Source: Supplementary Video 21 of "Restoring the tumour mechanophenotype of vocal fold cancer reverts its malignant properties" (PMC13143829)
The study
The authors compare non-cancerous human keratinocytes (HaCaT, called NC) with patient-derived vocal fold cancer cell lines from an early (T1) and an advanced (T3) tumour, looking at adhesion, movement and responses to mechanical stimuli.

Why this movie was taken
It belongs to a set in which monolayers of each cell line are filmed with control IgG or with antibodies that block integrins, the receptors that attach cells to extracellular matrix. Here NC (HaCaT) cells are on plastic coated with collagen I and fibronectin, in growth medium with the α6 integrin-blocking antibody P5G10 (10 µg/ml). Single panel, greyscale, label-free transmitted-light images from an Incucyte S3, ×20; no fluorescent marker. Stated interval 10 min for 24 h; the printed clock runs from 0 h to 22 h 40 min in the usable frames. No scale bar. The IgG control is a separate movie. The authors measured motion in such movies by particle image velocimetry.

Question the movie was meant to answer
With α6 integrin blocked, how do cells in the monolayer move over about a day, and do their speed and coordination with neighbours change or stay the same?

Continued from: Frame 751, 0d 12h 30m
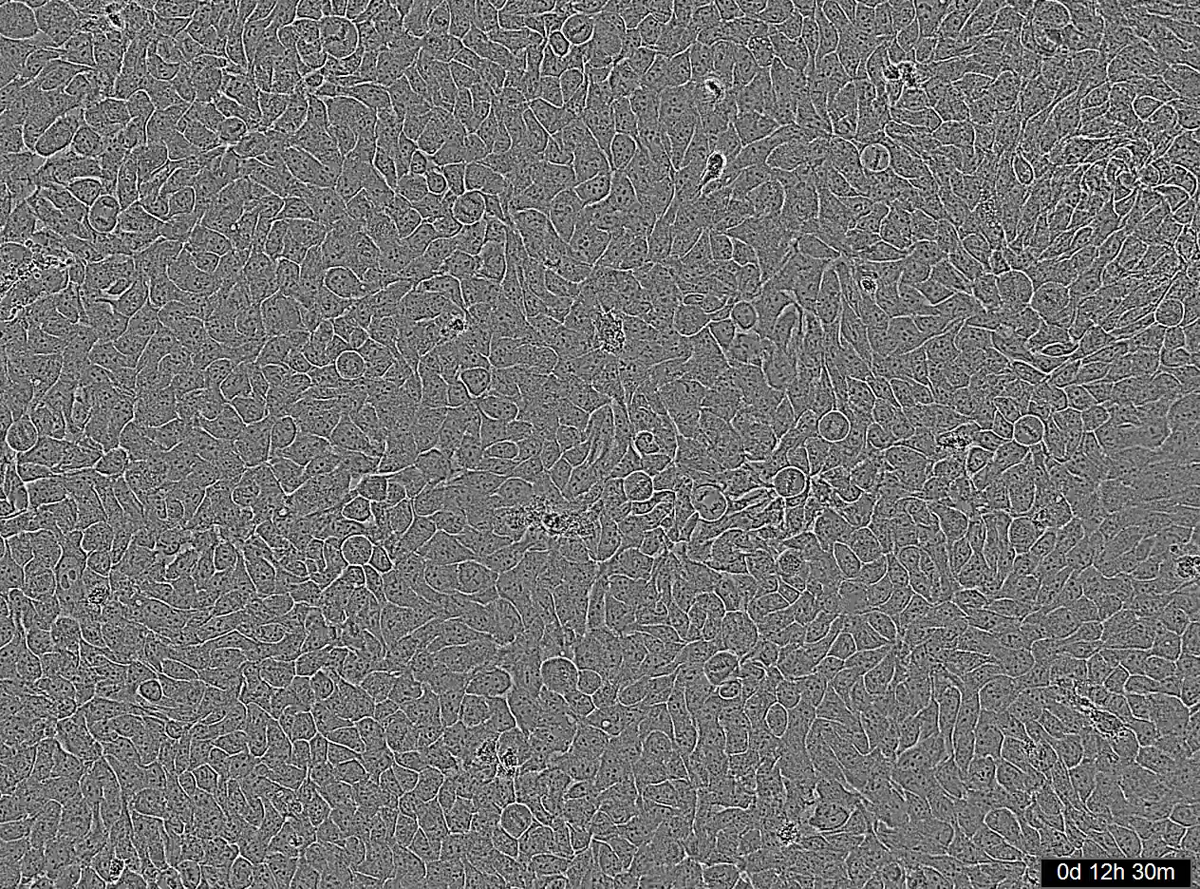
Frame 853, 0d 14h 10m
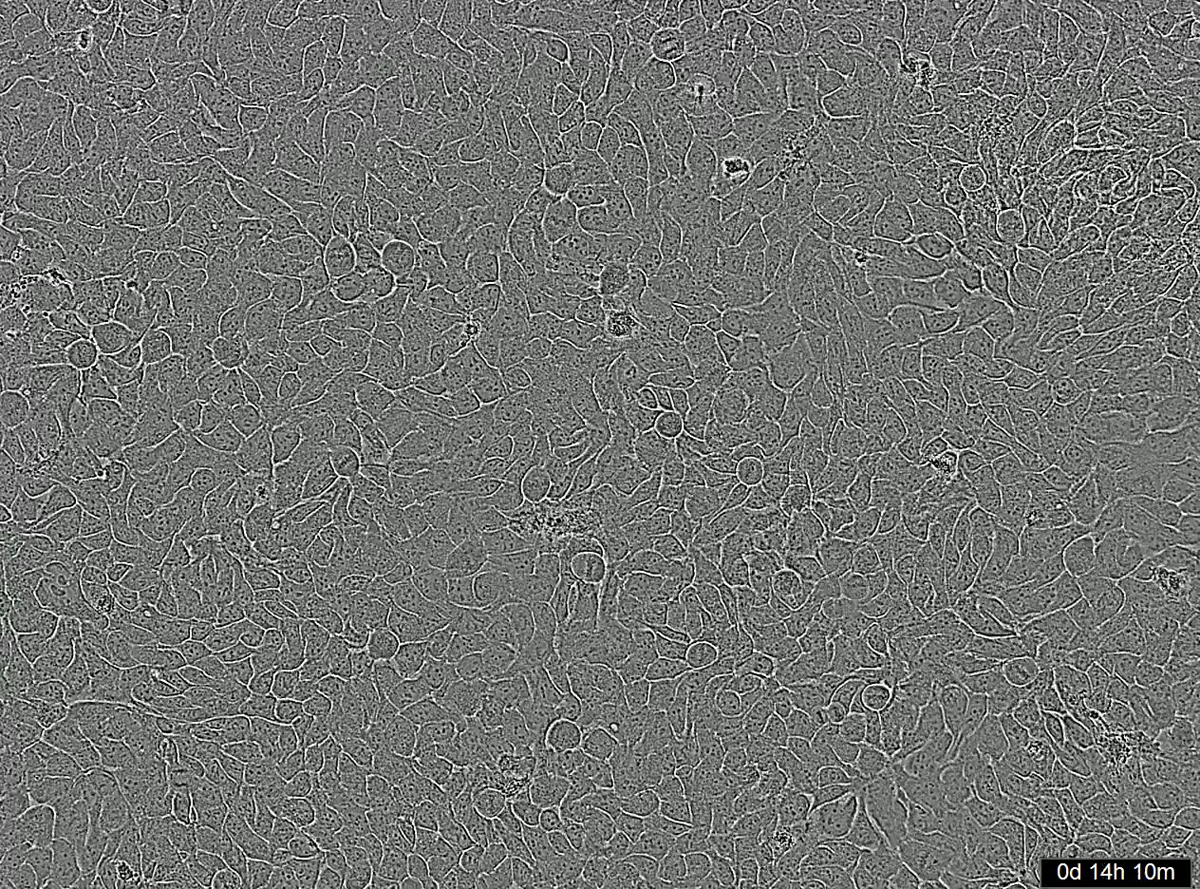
The sheet is still generating brief contraction foci, now in new places, so local tension seems to build and dissipate rather than settle. The focus between mid-sheet and the crowded patch tightens at 12h 40min and loosens by 13h. Another group rounds up in the lower half away from the patch around 13h 20min to 13h 30min and relaxes by 13h 50min. By 14h 10min, neighbours stretch radially around several rounded cells farther up on that side. Actomyosin pulses passed through junctions would explain this, with mitotic rounding as one trigger: two cells nearby show chromosome plates at 13h and have flattened away by 13h 20min.

Flow is now short-range. Most of the sheet ends about a third of a cell width from where it began; only the top corner away from the crowded patch streams, by up to about a width, outward. Two neighbouring clumps near the top shift up to half a cell width in opposite directions, while one near the lower edge on the crowded side moves about a width. Mid-sheet, a granular body compacts and a second rounded granular cell appears beside it by 13h 50min, possibly dying. A thin patch reopens near the lower edge, but the layer stays joined.

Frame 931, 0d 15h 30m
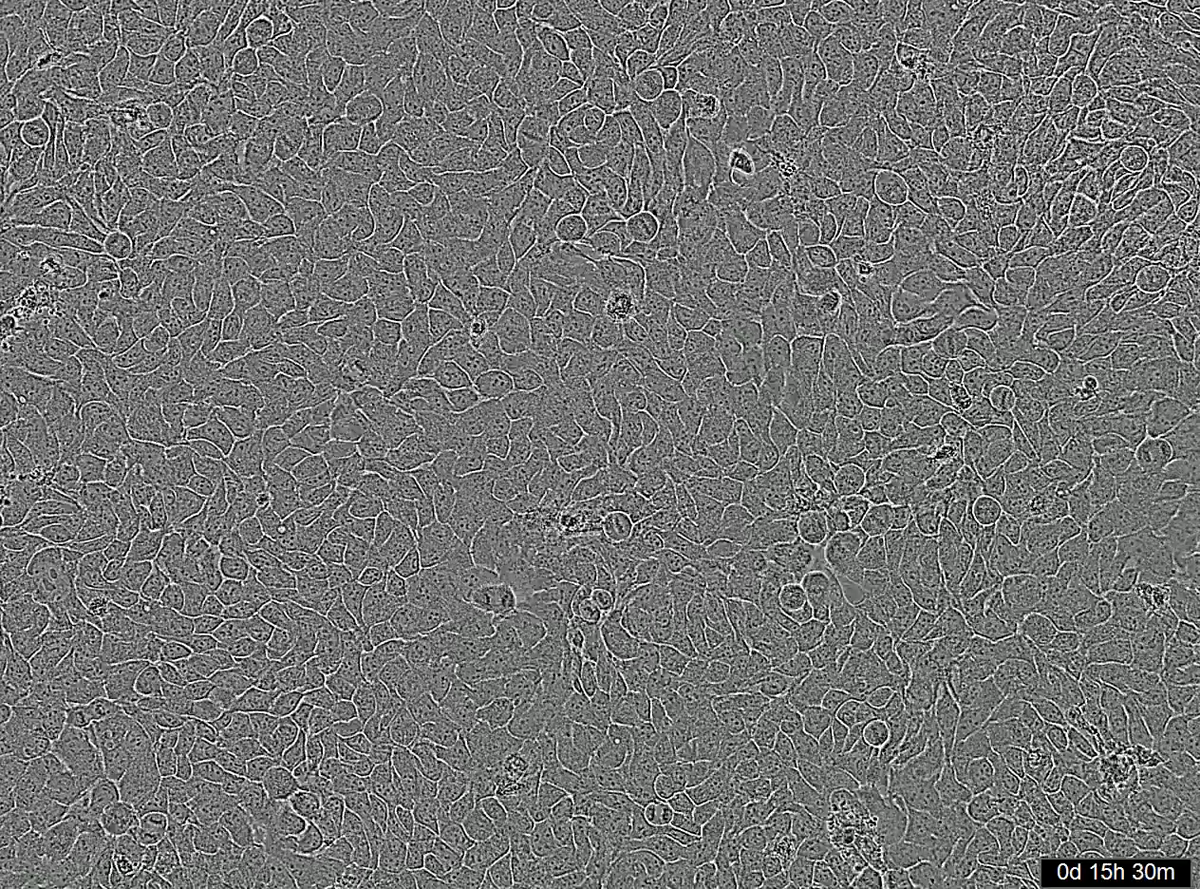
The sheet keeps producing local contractions, but most cells are now nearly stationary: most end a quarter of a cell width from where they began, and only one clump in the top corner away from the crowded patch moves about a full width. Cells are therefore probably pulling each other back and forth more than driving net flow. The focus of rounded cells on the side away from the crowded patch disperses by 14h 50min. Two others, one just below it and one below the crowded patch, hold from about 14h 50min to 15h 10min and relax by 15h 30min. A new cluster in the lower half then opens a small gap.

Turnover continues. Two rounded cells near the top show plates by 15h 10min and are gone 20 minutes later, probably divided. Mid-sheet, the second granular cell fragments around 15h and disappears, supporting death. Another near the crowded patch darkens and compacts, possibly dying. The sheet survives these losses. Cells in the IgG control have slowed to about the same local speed by this time, so the slowing is probably not caused by α6 blockade; crowding and a maturing sheet are more likely.

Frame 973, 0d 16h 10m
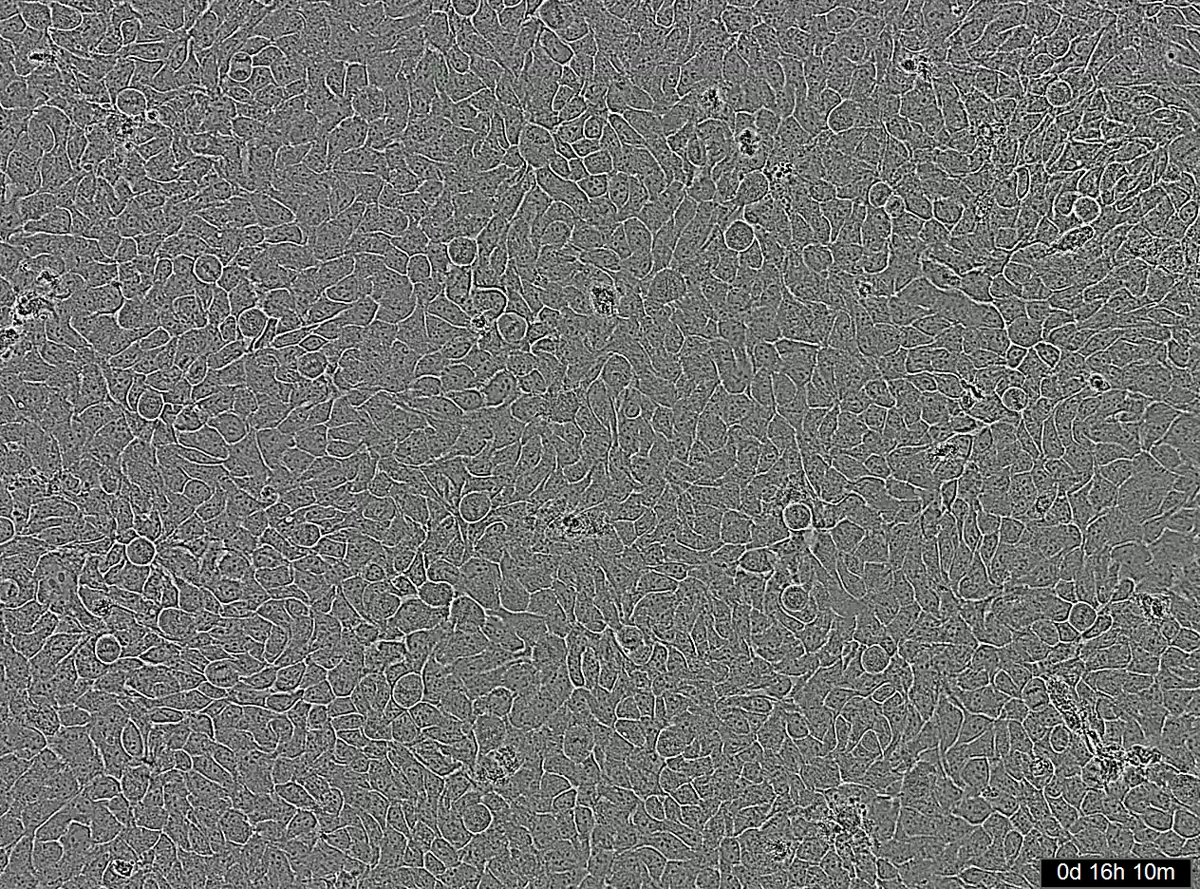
Cells keep contracting and relaxing around short-lived foci while net flow stays slow: most carried remains still shift by no more than about half a cell width, in differing directions. Near the top, neighbours gather around rounded cells, open a small gap by 15h 50min and relax by 16h 10min. The lower-half cluster spreads into a chain of rounded cells, then mostly disperses. Others form on the side away from the crowded patch, where cells draw into star-like arrangements with narrow gaps. Actomyosin pulses probably drive this, so β1-based traction and junctions still seem to transmit force under α6 blockade.

Below the crowded corner, ridged, bunched cells flatten into a broad thin area by 15h 50min, probably stretched as neighbours pull away. The large rounded cell above them becomes two small bodies at 16h 10min, a likely division; a mitotic cell in the lower middle divides and re-spreads by 15h 50min. The compact, bright-rimmed cell near the top breaks into a granular clump, consistent with death.

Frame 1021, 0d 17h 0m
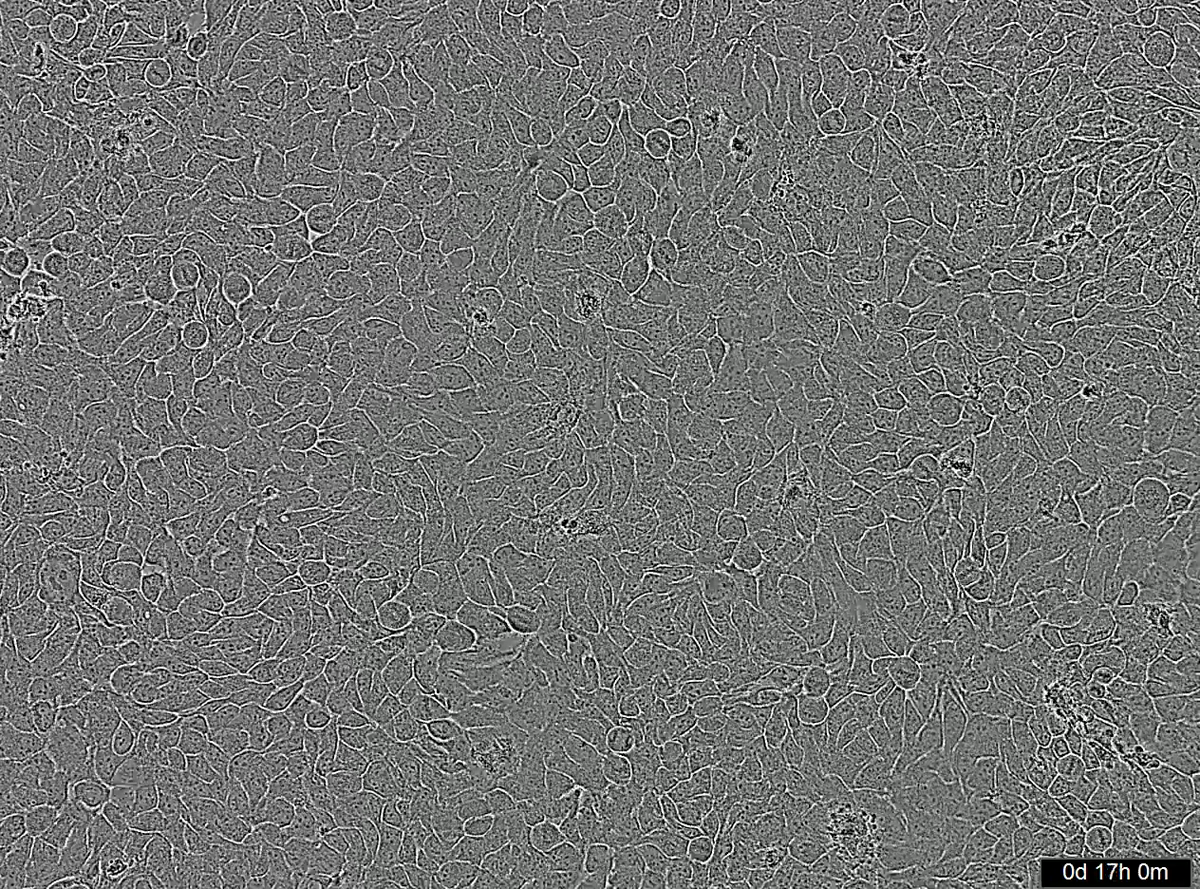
The sheet keeps forming contraction foci that last tens of minutes, while net flow stays slow: the carried remains I can follow move about half a cell width or less, in differing directions. On the side away from the crowded patch, neighbours draw out radially around a rounded cell, tightest from 16h 20min to 16h 40min, then slacken by 16h 50min. At 17h several cells just beside that spot are rounded, and another group gathers next to the edge clump. Tension may be passing from relaxing cells to their neighbours, through junctional pulling or a signalling wave, but independent foci could look the same.

A mid-sheet star builds from 16h 30min and loosens by 17h, while stretched neighbours in the lower middle open a small gap. Several lone rounded cells flatten by 16h 30min without clear daughters, so rounding alone does not prove mitosis. The thin area below the crowded corner is partly refilled, showing that cells still re-spread under α6 blockade.

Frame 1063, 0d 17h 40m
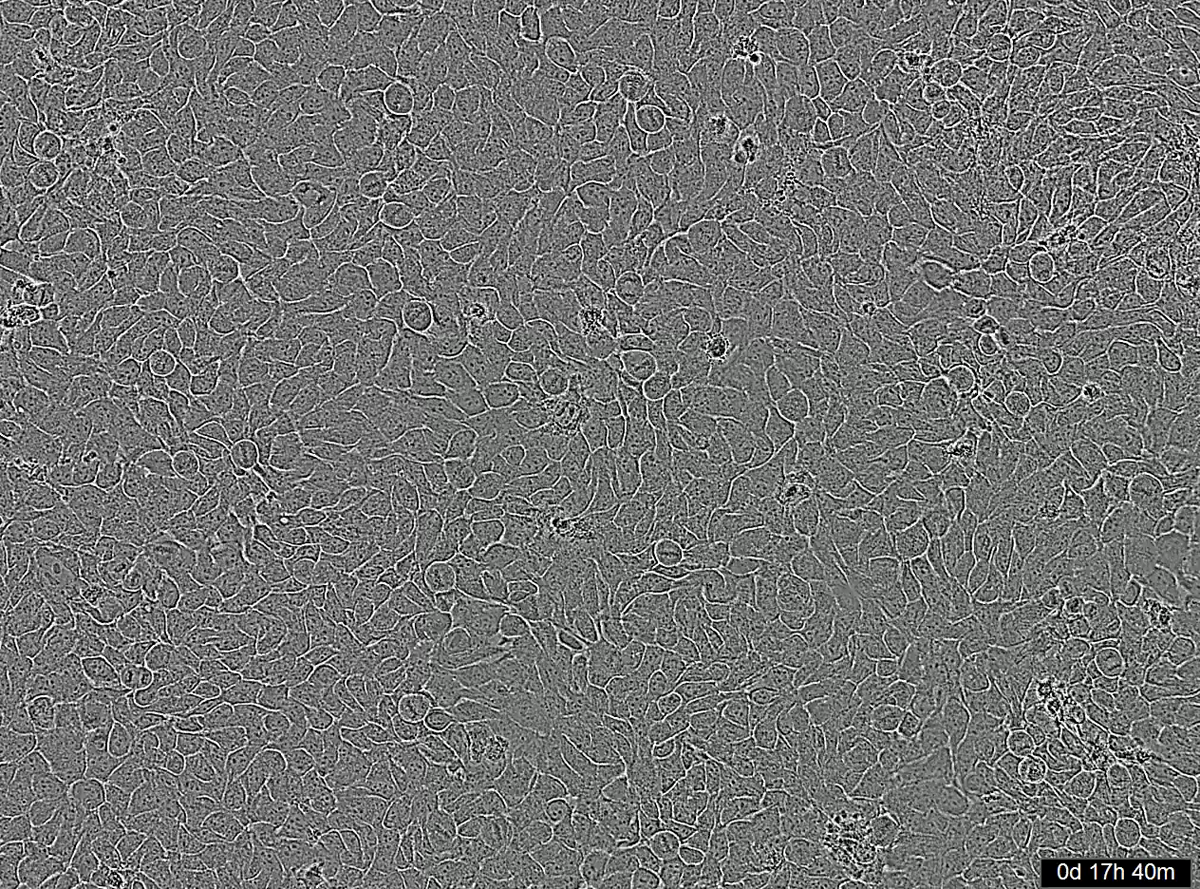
The sheet keeps shifting its contraction foci while making almost no net flow: the carried remains I can follow move less than half a cell width. On the side away from the crowded patch, the rounded group beside the old star tightens at 17h 10min and largely disperses by 17h 30min, and the neighbouring gap closes. Several cells below it, neighbours draw together and form a clear star around a rounded cell by 17h 40min. This fits tension passing between neighbours, but faint radial stretching was already there at 17h, so two overlapping, independent actomyosin pulses remain possible.

Division contributes to that group: one cell shows a probable chromosome plate at 17h 20min, becomes two small bodies 10 minutes later, and has flattened away by 17h 40min. In the lower half on the crowded side, another rounded focus slackens and its cells spread into a broad, thin area. Re-spreading therefore still closes local disruptions under α6 blockade. New granular clumps over intact cells are probably settled remains.

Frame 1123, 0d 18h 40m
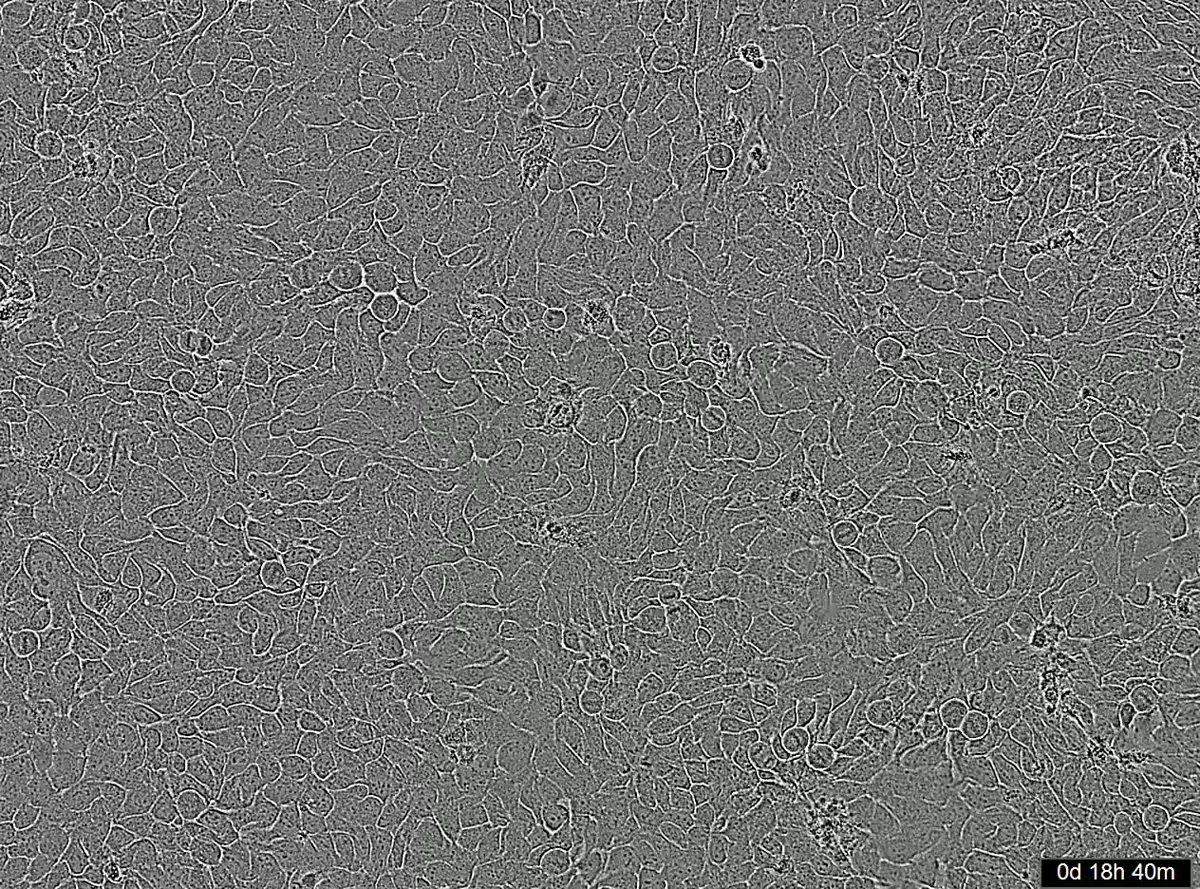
Cells keep contracting and relaxing around short-lived foci while net flow stays slow: most remains I can follow shift by half a cell width or less. The star on the side away from the crowded patch slackens by 18h. Its central cell shows a probable chromosome plate at 17h 50min, so mitotic rounding may have helped create that star, alongside any actomyosin pulse. Mid-sheet, neighbours pull apart a small angular gap by 18h 20min, and it closes by 18h 40min.

The strongest new focus is in the lower half on the crowded side. There, cells bunch into a row of rounded bodies from 18h 10min, tightest around 18h 20min to 18h 30min, while cells beside the row lie broad and thin, probably stretched by its contraction. Other rounded cells gather farther up on the opposite side by 18h 40min, and one nearby appears to be dividing. Junctions still seem to carry force, and cells still re-spread, after more than 18 hours of α6 blockade.

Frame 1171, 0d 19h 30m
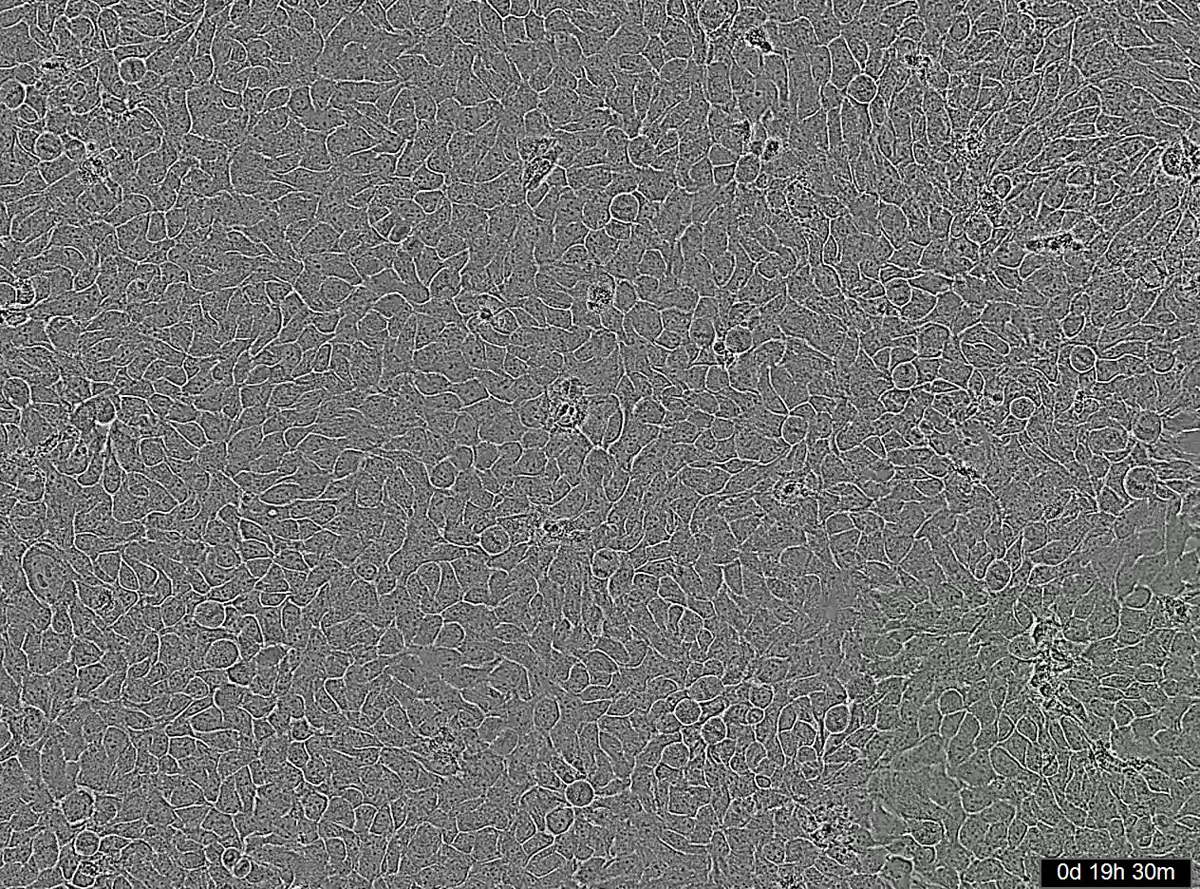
The sheet keeps renewing its contraction foci while net flow stays slow: most carried remains shift by about half a cell width or less, in differing directions. On the side away from the crowded patch, the rounded group pulls into a star with narrow gaps that holds until about 19h 10min, then slackens, and the gaps close by 19h 20min. The row in the lower half loosens by 19h, but its neighbours still lie broad and thin at 19h 30min, so re-spreading can lag behind relaxation. New stars form nearer the lower edge and, by 19h 20min, far from the crowded patch. These sites are separated by many cells, which favours independent actomyosin pulses over one travelling wave.

Beside the crowded patch, a large rounded cell stays round for about 40 minutes, separates its chromosomes at 19h 20min and flattens within 10 minutes. Two nearby cells divide around 18h 50min. Daughters still re-attach under α6 blockade, probably through β1 integrins.

